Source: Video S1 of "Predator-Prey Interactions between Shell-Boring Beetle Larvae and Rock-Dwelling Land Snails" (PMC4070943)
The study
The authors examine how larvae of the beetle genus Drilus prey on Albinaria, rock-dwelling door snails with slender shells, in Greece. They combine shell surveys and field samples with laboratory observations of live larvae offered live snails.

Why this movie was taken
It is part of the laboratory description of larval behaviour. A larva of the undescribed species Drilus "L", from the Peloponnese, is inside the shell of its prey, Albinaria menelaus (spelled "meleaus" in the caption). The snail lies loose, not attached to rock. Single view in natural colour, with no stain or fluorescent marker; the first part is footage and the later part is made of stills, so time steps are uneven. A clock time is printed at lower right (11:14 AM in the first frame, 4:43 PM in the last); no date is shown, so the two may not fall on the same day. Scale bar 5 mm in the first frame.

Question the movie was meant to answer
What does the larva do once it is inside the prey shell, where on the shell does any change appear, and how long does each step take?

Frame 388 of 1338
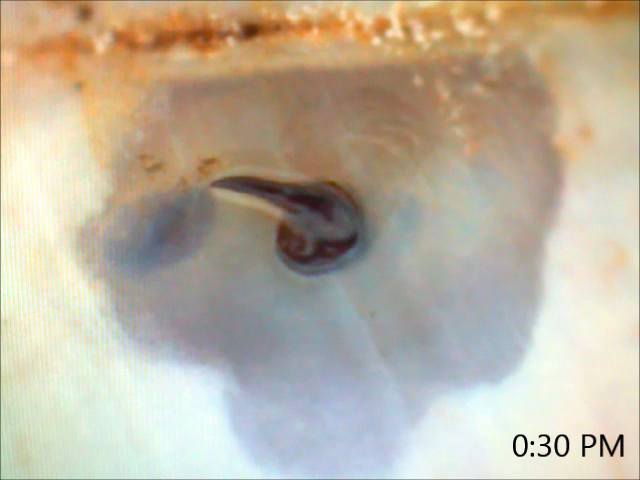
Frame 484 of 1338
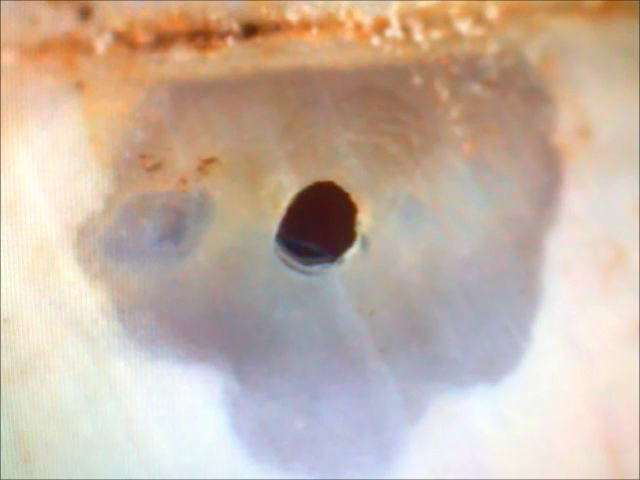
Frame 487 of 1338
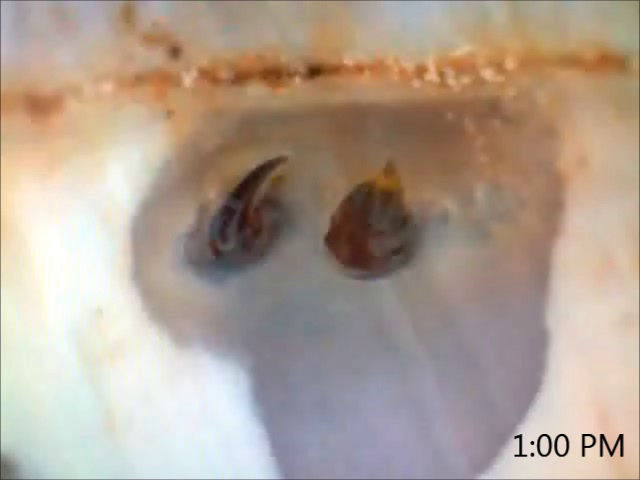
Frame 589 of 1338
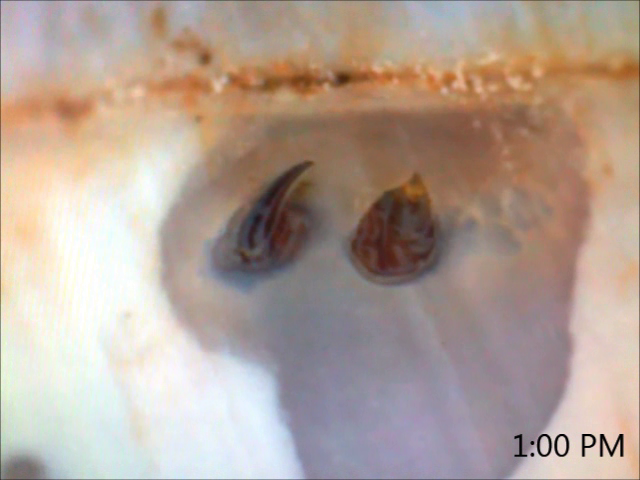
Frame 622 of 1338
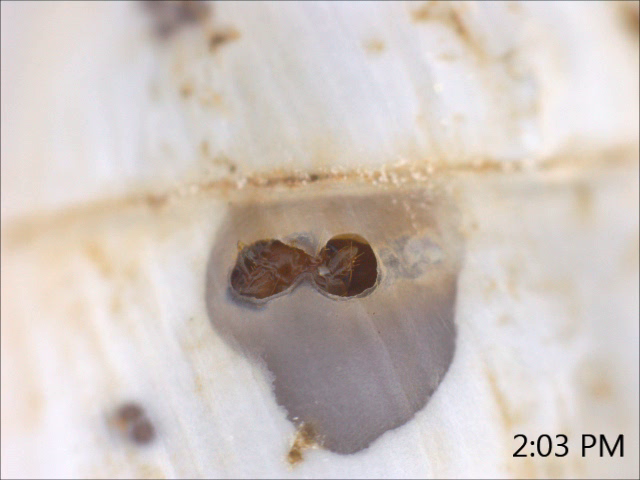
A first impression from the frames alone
Left and right mandibles may each work their own hole. Seen: the mandible from the first hole reaches toward the site of the second. The one later seen in the second hole curves back toward the suture and the first hole. The oval window at the second site is dark while the mandible is out of the first hole and pales as it withdraws. At 1:00 both holes contain mouthpart-like structures about 0.4 mm apart. Inference: opposing curvature and this in-phase shadow fit a mandible pair straddling the strip, so the two-hole layout may be a print of the mouthparts, and the final slot, about as long as the head is wide, could follow from that. Two mandibles are never clearly out together.

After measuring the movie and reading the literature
Beetle larva's two jaws may use separate holes
In one beetle larva cutting its way out of a snail shell, jaws bending in opposite directions came out of two separate small holes half an hour apart, but the holes are only about half as far apart as the jaw bases, so they are not a simple print of the jaw pair.

What could not be tested comes first. There is one larva and one exit. The two moving clips are half an hour apart, so no jaw can be followed from one hole to the other, and the second movie shows no exit boring.

The larva is inside the snail shell, cutting its way out. At 11:34 there is one small hole; to its left the wall is thinning into a window. At 0:30 a sickle-shaped jaw comes out of the hole and sweeps toward the window. By 1:00 the window is open and a jaw stands in it. The first reader proposed that the two holes are a print of the jaw pair, one jaw per hole.

Part of this is likely. The jaw at 0:30 bends counter-clockwise from base to tip in 6 of 6 measured frames. The jaw at 1:00 bends clockwise by eye and in 4 of 4 frames at a tight threshold, but the measured sign reversed in 4 of 4 at a looser threshold, and in an earlier attempt, where the outline includes the hole contents. Figure 4 of the paper shows both jaws out over the joined slot, bending in these two opposite ways. Two different jaws are therefore the better reading, unless the head flipped over between clips.

The straddling idea holds less well. At 1:00 the right-hand hole shows ridged mouthparts and a yellow palp or antenna, not a jaw. The holes are 0.41-0.45 mm apart, while the jaw bases are about 0.82 mm apart by hand reading. A jaw in one hole would put the middle of the face under the other. The ridges seen there fit; the predicted place of the other jaw fits only the edge of a flaking patch. This is inference. The joined slot, 0.83 mm, is close to the jaw span.

The shadow in the window is real, since nearby wall stays steady. It is darker on average with the jaw out (rho -0.52), as the reader said. But it stays dark while the jaw is largely drawn in, pales only on full withdrawal, and a patch on the other side changes with it. A head pressed to the wall explains this more simply. There was one such withdrawal.

The paper states that boring uses jaws and saliva and pictures the parts, but does not describe the two-hole start or which jaw did what. Its supplement plots finished holes only, as does the nearest later paper. Older Drilus papers were not read. This is a modest observation on a single animal; early hole spacing against jaw spacing in several larvae would settle it.

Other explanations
1. One jaw used both holes in turn. For: never two out in the movie; the jaw base swings round the rim (frames 283-355), so the head does turn; the loose-threshold curvature agrees with it. Against: the visible opposite bend would need the head to turn its other face outward between clips. About 0.2.
2. Pair straddling the strip, one jaw per hole (first reading). For: opposite bend; window darker in the same bout (rho -0.52). Against: no jaw in the right hole at 1:00; spacing half the base span; window stays dark as the jaw is drawn in. A closed-jaw version cannot be excluded. About 0.1.
3. For the shadow only: the head pressed against the wall, not the second jaw. For: both sides of the hole darken together (rho 0.87 from frame 286); paling only with full withdrawal. Against: over the whole clip the link is weaker (0.65), and one withdrawal is one event; the second jaw as part of that head is not excluded. About 0.7.
4. Camera exposure or wetting. Against: control wall steady within a few percent. Under 0.05.
5. Hole sites set by thin spots or old marks in the shell. Brown specks lie by the left site; not testable with one shell.

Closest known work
NEAREST, opened: PMC4070943 (source). Same event; jaws plus saliva stated; window, hole and paired jaws pictured. Left as new: which jaw used which hole, and the spacing against the jaw span, in this one larva.
PMC12497399 (opened): Drilus holes with jagged edges and irregular mandibular scratches; cites oval exit holes 0.92-1.38 mm. Finished holes only, no two-hole start.
PMC9598140 (opened by keyword): related Malacogaster larvae have simple, narrow, sickle-shaped mandibles; no boring geometry in the passages returned.
PMC5244880 (opened by keyword): no match for Drilus or mandible.
PMC8222264 (abstract only): asymmetric mandibles of a shell-breaking carabid, a different mechanism.
Older Drilus papers cited there (Schilthuizen et al. 1994; Orstan 1999) were not read and could hold this.

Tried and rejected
Shadow as proof of the second jaw: not accepted, because shade does not follow protrusion and the far side darkens too. First curvature measure put 1:00 on the same sign as 0:30; discarded because the mask was 60-68 px wide and held the hole contents. A check gave opposite signs at threshold 80 but the same sign at 90; reported as not robust. SIFT was unavailable; template search used instead. Frame 712 registered poorly (0.43), so 'slot as long as the head is wide' was not tested. Automatic segmentation at 1:00 merged both holes, so those centres are hand-read. Video S2 has no exit boring.

